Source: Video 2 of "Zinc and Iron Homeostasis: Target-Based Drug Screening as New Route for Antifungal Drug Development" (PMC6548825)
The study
The authors build fluorescent zinc and iron sensor strains of the fungal pathogen Candida albicans, by fusing metal-regulated promoters to GFP or dTomato, for use in screening drugs that may disturb metal homeostasis.

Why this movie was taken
It is part of testing the sensor strains before the screen. C. albicans (CaI4 background) carries a genome-integrated Hap43prom-dTomato construct: the promoter of the iron-regulated gene HAP43 drives the red protein dTomato, so red reports activity of this promoter. Cells were grown with 5 μM TPEN, a metal chelator, in RPMI at pH 5.6 (the medium used for yeast-form growth) at room temperature in a 96-well plate. Single panel: transmitted light (grey) with the red channel overlaid, 20-fold magnification. The methods state one image per hour for 24 h; this file has 16 frames and the two frames checked show no clock or scale bar, so the exact time of each frame is uncertain.

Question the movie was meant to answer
Does red reporter fluorescence change while the cells grow with the chelator, and if so, when and in which cells?

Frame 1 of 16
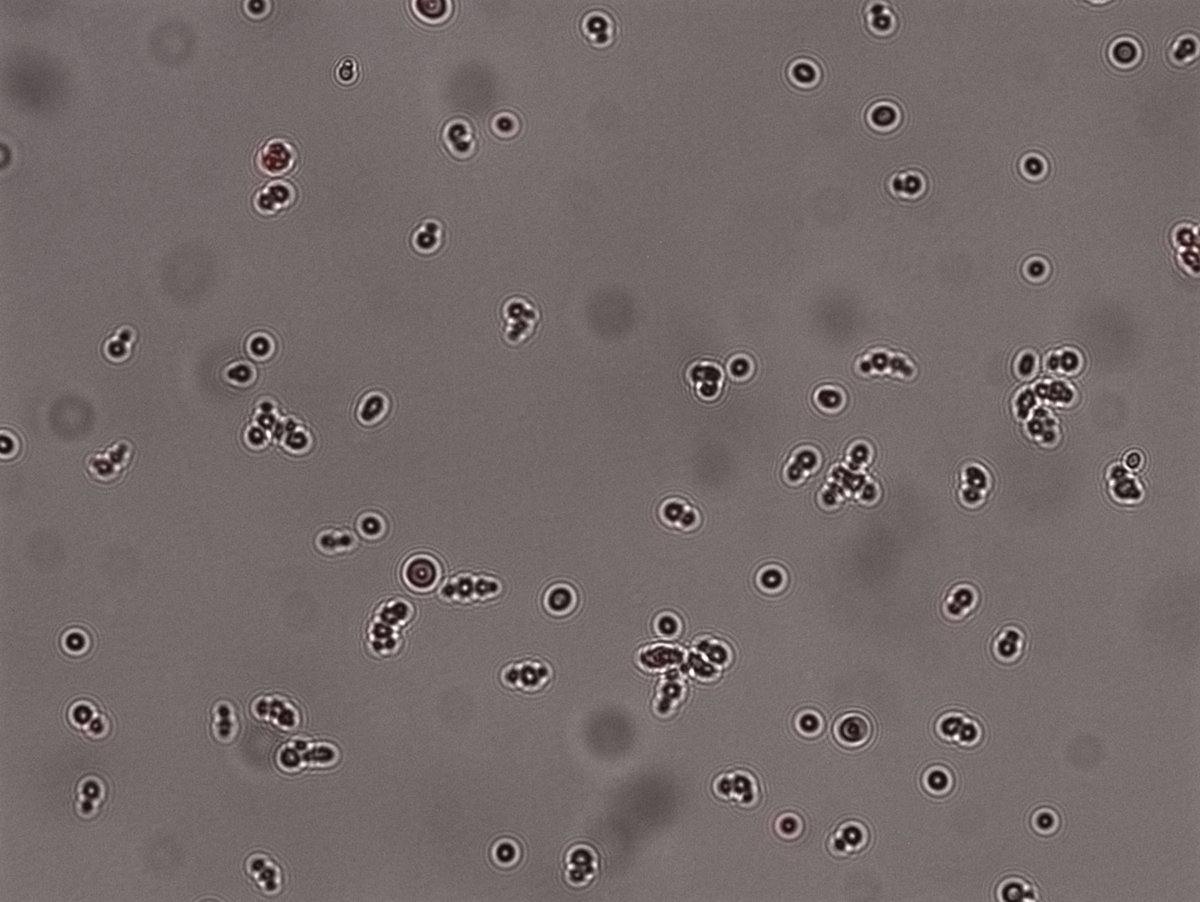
These are Candida albicans yeast cells, each carrying an integrated reporter in which the HAP43 promoter drives dTomato. Known work places Hap43 in the iron-starvation circuit. When iron is plentiful, the GATA repressor Sfu1 keeps SEF1 off. When iron falls, Sef1 activates HAP43, and Hap43, acting with the CCAAT-binding complex, shuts down iron-consuming genes such as those for respiration and Fe-S proteins, while supporting iron uptake (PMC5717023, PMC8217685). TPEN enters cells and binds zinc very tightly but also ferrous iron, so the experiment asks whether chelation lowers usable iron enough to switch this promoter on. dTomato must mature and is stable, so the signal will lag behind promoter activity and persist after it, unless growth dilutes it.

At the start, the population is in yeast form and appears to have been dividing: single round or oval cells sit beside mother-bud pairs and small groups of attached cells, with no obvious hyphae. Nearly all show little or no dTomato, so the promoter is probably near its basal level. The clearest exceptions are one compact granular body, either a swollen cell or a clump of small cells, and a group at the field edge, with weaker signal in a few others. These could be early responders, or stressed or dying cells that autofluoresce; one frame cannot distinguish them.

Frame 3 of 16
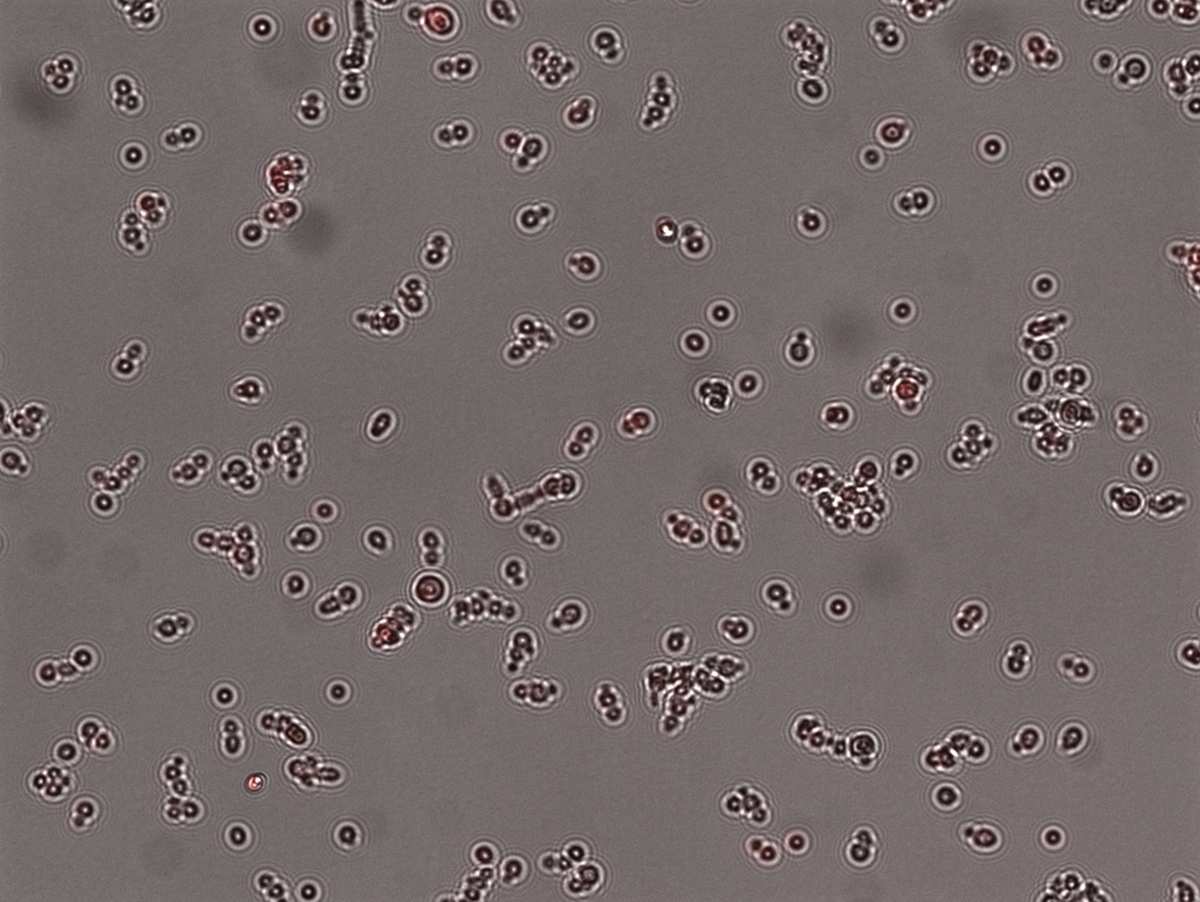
The HAP43 promoter is probably becoming more active, but in only part of the population, while the cells keep growing. dTomato rises in cells that can be followed throughout, including an initially dim oval cell, the large round cell and the small chain beside it, so the increase is not only from brighter cells arriving. Many neighbours remain dim. The companion movie of the same reporter without TPEN shows an equally large early rise, so this step is not yet a response that can be credited to the chelator. Transfer into fresh medium, or iron reserves that differ between cells, could drive it.

Growth shows that 5 μM TPEN has not stopped division: single cells have gained buds and attached clusters have enlarged. Budding does not explain the whole rise in cell number, because many cells, and a few short filaments, appear in empty areas by frame 2 as out-of-focus cells become fewer, so suspended cells were probably settling.

The bright granular body opens into several small round cells, so it was probably a living clump or a budding cell, which weakens the dying-cell explanation. Two very bright compact objects new in frame 3 could be dead cells or debris.

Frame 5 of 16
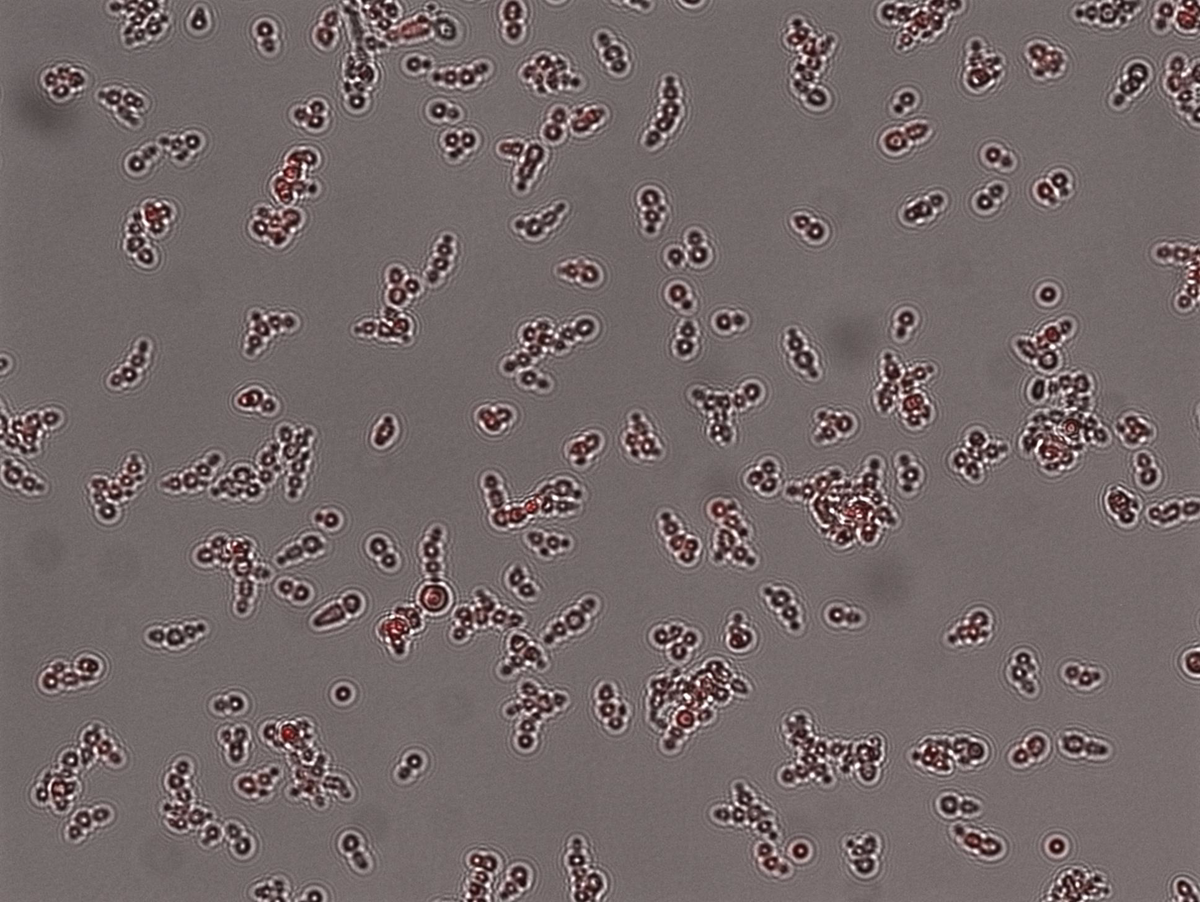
The HAP43 promoter now appears active in a larger share of cells, still unevenly, and reporter accumulation is outpacing dilution by growth in many lineages. Both large clusters, nearly dark earlier, contain distinctly dTomato-positive cells, although overlapping cells make their centres look brighter. The signal also strengthens in a short elongated chain and the large round cell, where overlap explains less.

Division continues mainly as budding yeast: single cells and pairs have become groups of three or more, so any iron limitation is not yet growth-stopping. Many new buds look dimmer than their mothers, perhaps because they are thin or contain newly made, immature dTomato. Two single cells stay positive without budding, fitting retention without dilution, but another unbudded cell stays dark, so slow growth alone does not explain expression.

A second swollen cell, smooth and lying near the field edge beside an elongated cell, is dTomato-positive through frame 4 and by frame 5 is a shrunken, unlabelled outline. It probably died and lost its contents; transfer into the neighbour is less likely, because that cell was already positive. The granular clump, by contrast, keeps its signal as it gains cells. The two compact bright objects vanished by frame 4, so they were probably loose debris or dead cells.

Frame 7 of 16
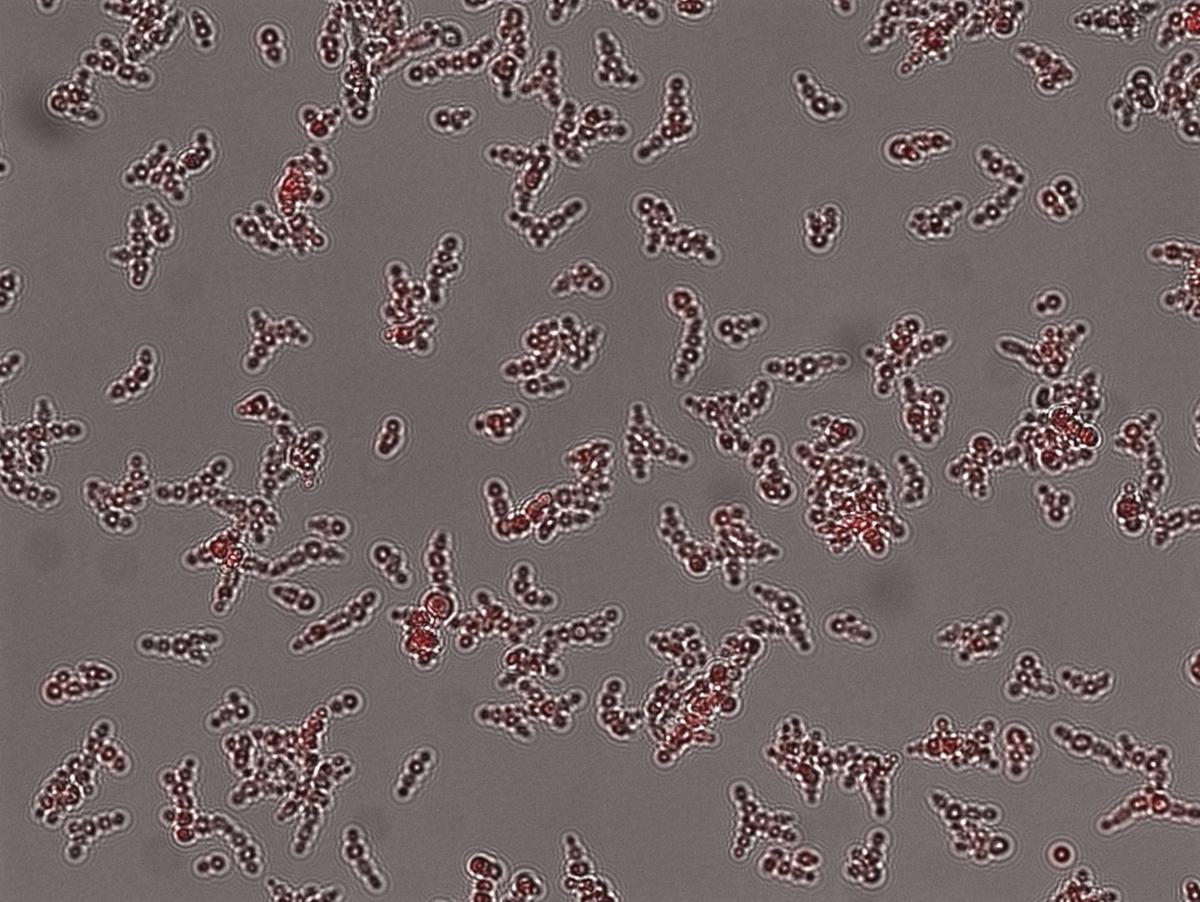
Budding continues under TPEN while the HAP43 promoter stays active, most clearly in a subset of cells inside the growing microcolonies. Cell-covered area grows by about 40% since frame 5, against about 70% over the same frame numbers in the companion movie without TPEN, so growth is probably slowed, although wells and timing may differ. Daughters remain attached as branched chains of rounded cells, so this is yeast growth with incomplete separation rather than a hyphal switch. Neighbouring groups now touch, through growth and some shifting of loosely held cells.

dTomato strengthens stepwise in both large clusters and in the cells beside the large round cell. Here the untreated companion has already parted company: its signal per cell area falls by about a third over these frames as cells multiply, whereas here it still rises. Stacking adds to the brightness, but some crowded groups stay fairly dim and a lone unbudded cell remains positive, so crowding is not sufficient or required. Many outer buds and extending chains are dimmer, fitting inheritance of diluted, partly immature reporter, with older cells keeping more; lower promoter activity there cannot be excluded.

The dark unbudded cell noted earlier budded by frame 6 and has since joined a small chain, so it was not arrested. The bright branched chain near the field edge arrived in this frame and is not evidence of induction.

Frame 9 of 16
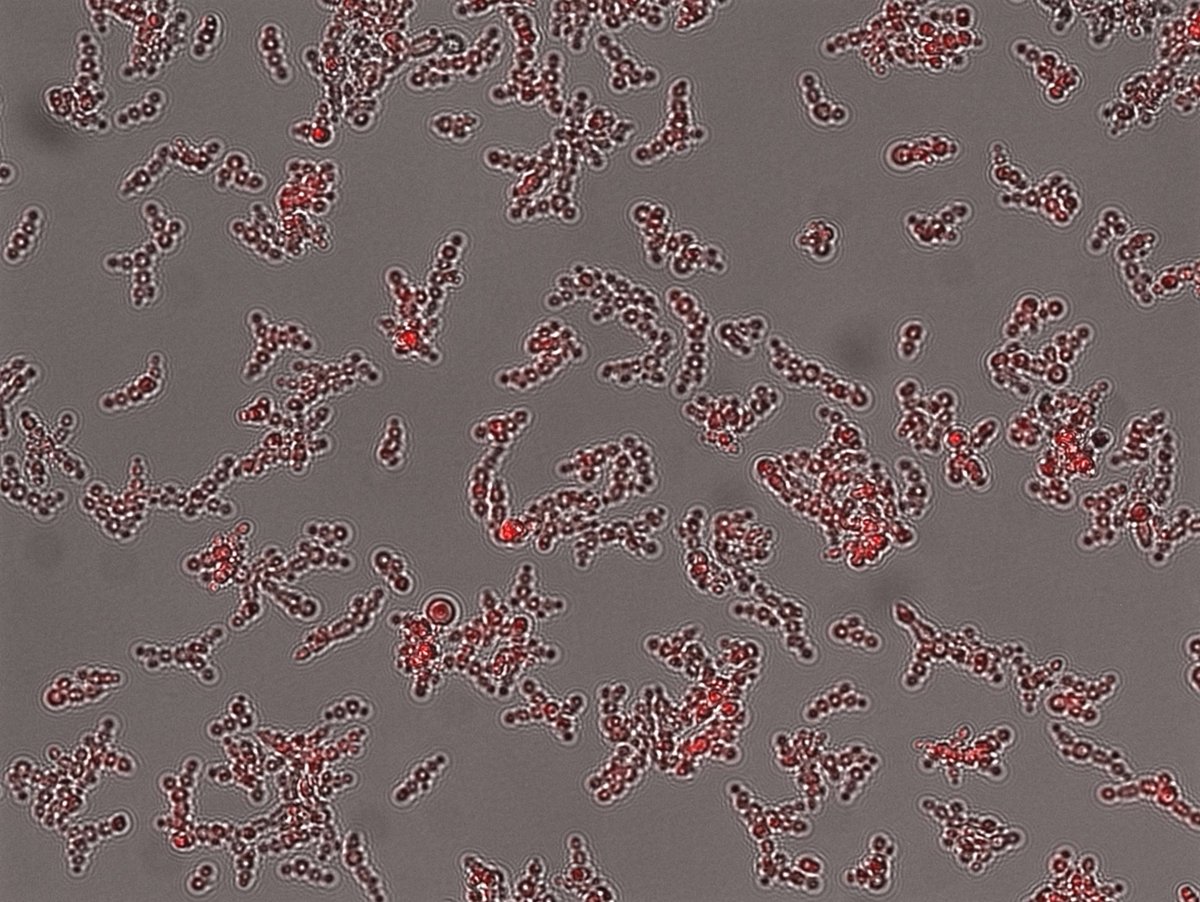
The HAP43 promoter now appears active, at least weakly, in most of the population, with a few much stronger expressers on top. Small groups lying apart from the clusters, nearly dark two frames ago, now show dTomato in several of their cells, including a short isolated chain of three to four cells. Because stacking and crowding are minimal there, this weakens local iron depletion as the main trigger and fits a shared fall in usable iron, probably from chelation plus reserves being divided among daughters. Focus shifts slightly, but the rise spans both intervals.

Some outer cells in the chains have also gained signal, so their earlier dimness was probably partly delayed expression or maturation. Division continues by budding, so synthesis must still exceed dilution.

A few cells brighten sharply, including one at the base of a branched group and a round cell between the clusters. Strong induction, overlap or a dying cell could each explain this. The large round cell has separated from its neighbouring chain and stays moderately positive without an obvious bud.

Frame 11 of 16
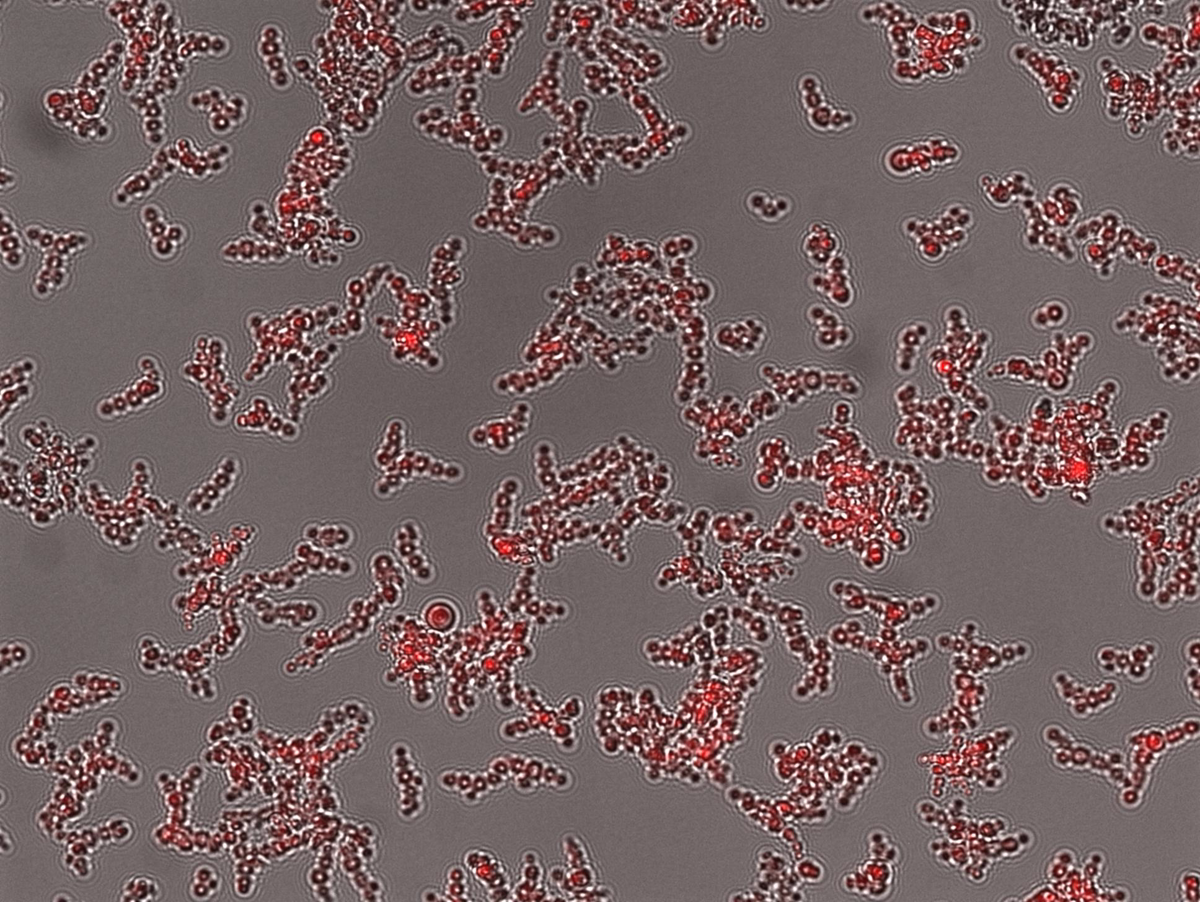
The HAP43 promoter probably remains active across most lineages, with dTomato made at least as fast as continued budding dilutes it. By this frame, many outlying chains and outer cells show clearer signal, although most of the gain comes in the second interval, when focus also shifts, so a sudden induction step is not established. The population remains in yeast form.

Expression still differs between groups. One dense cluster at the field edge stays almost dark, further evidence that crowding alone does not trigger the promoter; its cells may share lower induction or be poorly focused. A short isolated chain stays distinctly positive while adding few cells, consistent with slower dilution.

The sharp brightening noted in frame 9 was partly positional: the cell at the base of a curved chain dims, while the round cell between clusters dims and then brightens as its group rearranges. Chains also fold and join neighbours, so cluster enlargement is not all division. The large round cell stays positive without an obvious bud.

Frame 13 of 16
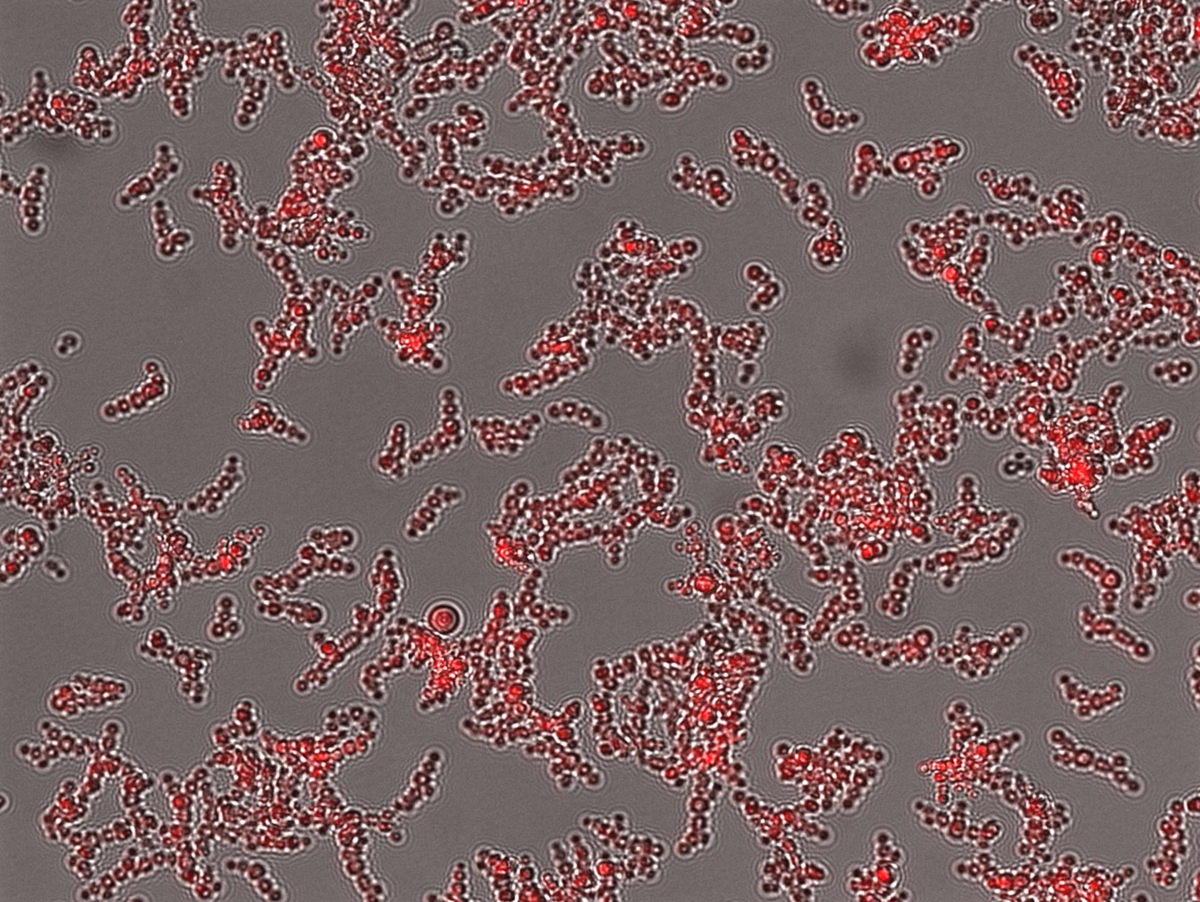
The HAP43 promoter probably remains active across most lineages, and dTomato synthesis now clearly exceeds dilution by growth: total reporter rises by about half over these two intervals while cell-covered area grows by less than a fifth. The total depends little on focus, so the gain is real, although the look of a jump midway is partly a focus change and is not clear evidence of a new induction pulse. The large round cell, which shows no obvious bud to dilute it, also brightens. Budding continues: microcolonies enlarge and meet, although drifting, folding chains also build this network.

One intensely positive round cell keeps its signal through both intervals while its chain moves away from the crowded cells. This fits strong expression or retention of stable dTomato better than stacking alone. Small terminal buds still tend to be dimmer than larger, probably older cells.

The dark cluster at the field edge is now dim rather than dark: signal there about doubles but stays below the average, and positive cells drifting in prevent calling this late induction. A dark pair beside a bright cluster stays nearly unlabelled after appearing midway, and an oval cell on the same cluster, apparently the one present since frame 1, is still dark, so induction is not universal; these cells could be inactive or dead.

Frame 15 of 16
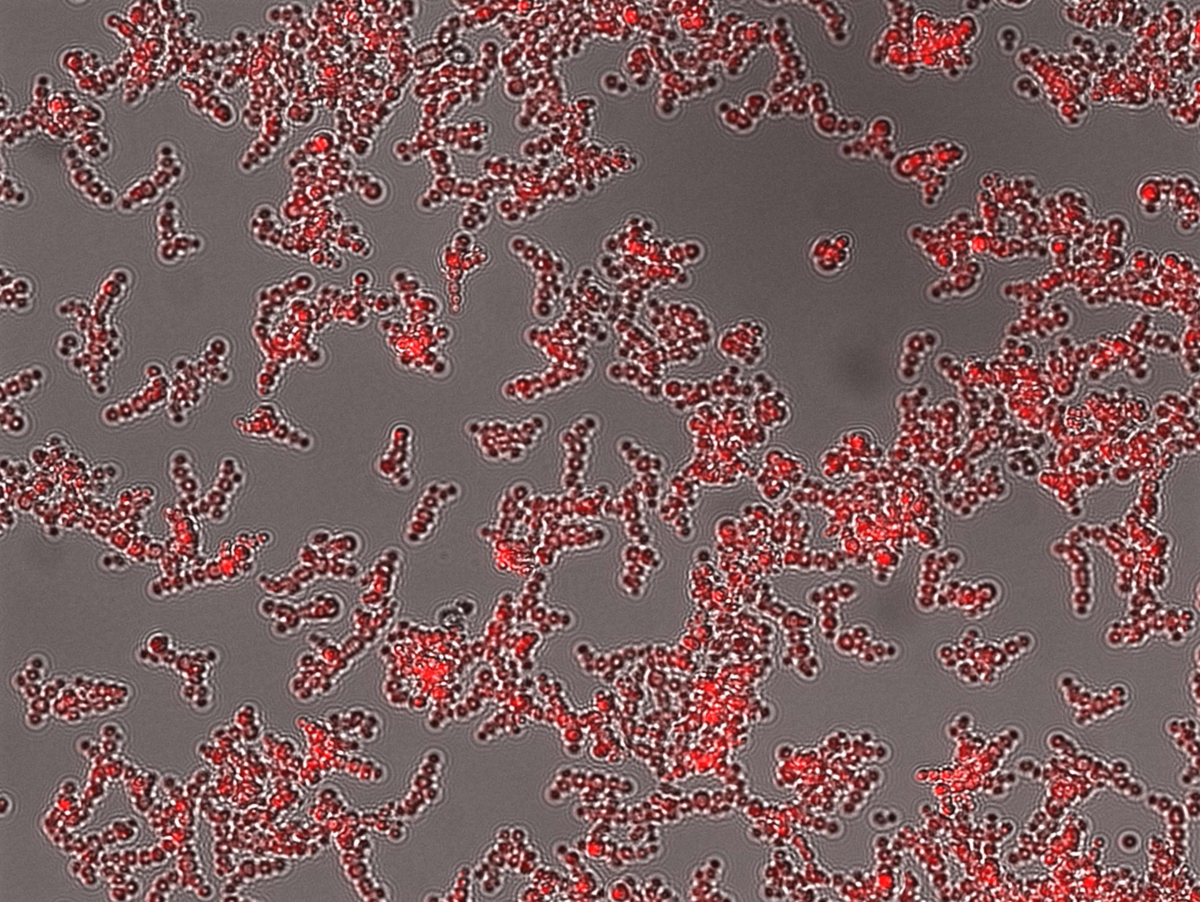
The HAP43 promoter probably remains active in most lineages. dTomato persists in isolated chains and strengthens in several dense clusters, although stacking and a focus change midway exaggerate part of that rise. Growth now looks uneven: large microcolonies thicken through budding and by gathering drifting chains, while several small isolated chains add few cells. This could reflect tightening metal or nutrient limitation, but it is not a population-wide arrest.

The large round cell, whose dTomato signal had climbed about tenfold since frame 1 without an obvious bud, is still intact midway, then is gone. A small, crumpled, nearly unlabelled body lies in its place, so the cell probably lysed and released its soluble dTomato, much like the swollen cell lost by frame 5, though displacement by the adjoining cluster cannot be excluded. Its long climb shows continued synthesis, not just retention.

The intensely positive round cell again keeps its signal as its chain shifts, whereas the brightest clump nearby dims as its cells rearrange, showing that stacking had inflated it. The dark pair stays nearly unlabelled among positive neighbours, strengthening the case that those cells are inactive or dead.

